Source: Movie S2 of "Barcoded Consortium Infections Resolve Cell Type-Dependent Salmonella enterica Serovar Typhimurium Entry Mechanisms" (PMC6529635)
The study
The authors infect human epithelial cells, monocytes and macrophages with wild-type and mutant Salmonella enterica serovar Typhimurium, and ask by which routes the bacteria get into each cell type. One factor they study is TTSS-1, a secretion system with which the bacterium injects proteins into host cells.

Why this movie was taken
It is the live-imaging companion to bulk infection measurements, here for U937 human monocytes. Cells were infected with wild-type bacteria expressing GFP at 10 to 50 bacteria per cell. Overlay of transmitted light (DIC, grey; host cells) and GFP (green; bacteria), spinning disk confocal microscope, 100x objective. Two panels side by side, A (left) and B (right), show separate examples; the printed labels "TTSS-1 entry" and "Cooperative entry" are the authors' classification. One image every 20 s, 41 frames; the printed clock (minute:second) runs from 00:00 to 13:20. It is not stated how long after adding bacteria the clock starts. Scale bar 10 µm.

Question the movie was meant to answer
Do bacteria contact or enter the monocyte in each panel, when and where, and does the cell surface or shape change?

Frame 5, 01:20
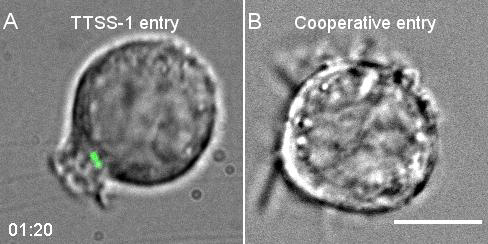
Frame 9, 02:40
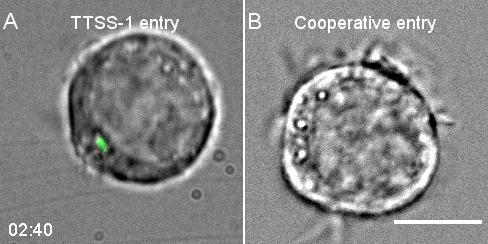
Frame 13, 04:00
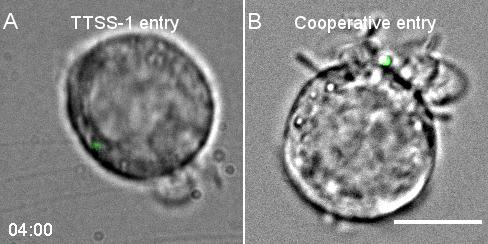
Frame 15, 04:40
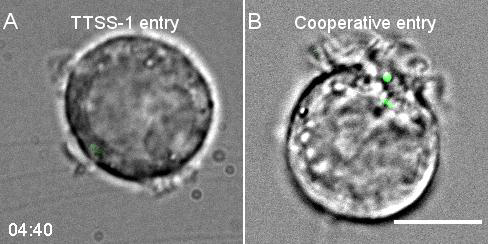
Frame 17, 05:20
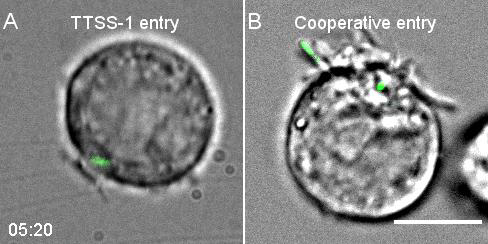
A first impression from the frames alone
The ruffling zone travels around monocyte B and leaves its internalised bacteria behind. Frames: the first projections rise at the upper left (00:40). Activity then centres on the top and upper right (01:20-07:00), the right flank (08:40-11:20) and the lower right flank (12:20-12:40). The upper-left margin is largely smooth late on, yet the main GFP cluster still lies under the upper part of the cell. Known: SopB/SopE-driven ruffles normally centre on the injecting bacterium. Inference: ruffling has partly uncoupled from the bacteria that started it. It could spread as a self-propagating actin/phosphoinositide wave, follow the newest dockers, or be pushed outward as the old patch uses up its spare membrane. The notes describe each stage but not the overall directional drift.

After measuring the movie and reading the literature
Ruffling shifts sideways around a Salmonella-infected monocyte
In one of two filmed monocytes, the patch of membrane ruffling set off by Salmonella shifts about a sixth of the way around the cell in about five minutes while the cell turns little in the image plane; bacteria arriving beside the patch may cause this, but the cause was not tested.

The tests that would settle the cause (all bacteria seen in 3D, washing after the first ruffle, an actin or lipid probe) cannot be run on these movies. What follows is what can be seen in one cell.

The first reader saw the ruffling zone of monocyte B travel from upper left to lower right, leaving its bacteria behind. A shift is there. Protrusion texture around a fitted outline is centred about 20 degrees right of the top from frame 6 to 21, then moves to about 80 degrees by frames 32-41. Upper left falls quiet by about frame 23; lower right rises from about frame 29. But the start at upper left is weak, and the top-right sector stays active apart from a dip in frames 32-36, when focus also changes. The zone is extended on one side and trimmed on the other. At the end 3 of 8 GFP groups lie behind the active arc and 5 of 8 under it.

In-plane rotation accounts for little: about 6.5 of 55-60 degrees during the main shift, by a test that recovered known rotations. Rolling out of the plane is untested.

Bacteria touch the right flank at 08:20 and 09:20, just before or as the lower-right sector rises, and a GFP body lies under it by 12:20. This favours new arrivals. Three results speak against that as the whole story. Flank ruffles came and went before these contacts. Bacteria on the upper-left edge in frames 14-17 did not keep that side ruffling. And the flank contact cannot be followed without a gap to the later internal body. Missing GFP is weak evidence, since ruffles began eight frames before any GFP appeared.

The one-way shift is in 1 of 2 monocytes. In the other, A, projections rise on both sides of the entry site, with no GFP in view there, and later return to it. In 2 of 2 HeLa panels ruffles stay at the entry site. Macrophages were not measured.

The paper calls panel B cooperative entry; Fig. 3B stops at 08:00, and the text read does not mention the shift. Docking at ruffles, with a proposed increase in ruffle size, is known from HeLa cells. I give lopsided extension by new arrivals about 50%, intrinsic spread about 20%, rolling or focus about 20%. What is left as new is one measured shift in one cell, cause untested.

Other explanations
1. Intrinsic spread of ruffling, independent of new dockers, about 20%. For: early flank activity before visible flank contacts; upper-left contacts not followed by lasting ruffles; in A, flanking projections on both sides without GFP (1 of 2 monocytes). Against: no front is seen leaving the top in B; centroid flat for 15 frames; HeLa ruffles stay put (2 of 2 panels); in A activity returns to the entry site; GFP absence is weak, as ruffles in B begin at frame 3 and GFP first appears at frame 11, and DIC rods without GFP pass (frames 21, 33).
2. Rolling out of the plane, sideways movement or focus change showing another part of a 3D ruffle zone, about 20%. For: focus/halo change in frames 32-38; cell centre moves sideways; the internal GFP drift opposes the rim shift. Against: flank still active in frames 39-41 after the halo fades; the shift starts before frame 32. Rolling was not tested and cannot be here.
3. Early cell death or stress protrusions on the flank, about 5%. For: the paper notes early circumferential blebbing in some monocytes. Against: sheets and spikes rather than round blebs, one side smooth.
4. In-plane rotation: about 6.5 of 55-60 deg during the main shift; rejected as the main cause.
Remaining about 5%: other or mixed.

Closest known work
Nearest: PMC3406100 (opened), HeLa cells: Salmonella stop and dock at ruffles, more bacteria per ruffle at higher MOI; it proposes that more docked bacteria enlarge the ruffle. Same: successive arrivals at one ruffle. Left as new: only a measured angular shift of the ruffling zone in one round monocyte, cause unknown.
PMC5471308 (opened, passages): SNX18 and PtdIns(3,4)P2 probes gather transiently at docking sites and ruffles; no travelling zone in the passages read.
PMC11006906 (opened, passages): membrane reservoirs feed invasion ruffles, needing SopB; about supply, not drift.
PMC5481797, PMC4289068 (search results only): travelling circular dorsal ruffles without bacteria; an analogue for rival 1.
Ten searches (titles and abstracts) found no migrating Salmonella ruffle zone in a monocyte; that is a limited search.

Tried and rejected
First segmentation included halo, ruffles and the neighbour; replaced by inscribed circles. First panel A kymograph used a failed circle and is discarded; repeated. Spearman p-values not used. In-plane rotation rejected as main cause. S3 not measured. The neighbouring cell (frames 17-24) hides the lower-right sector of B, so an earlier onset there cannot be excluded. 'Newest docker sets the ruffle position' as a full account is rejected: upper-left contacts at frames 14-17 were followed by quieting there.

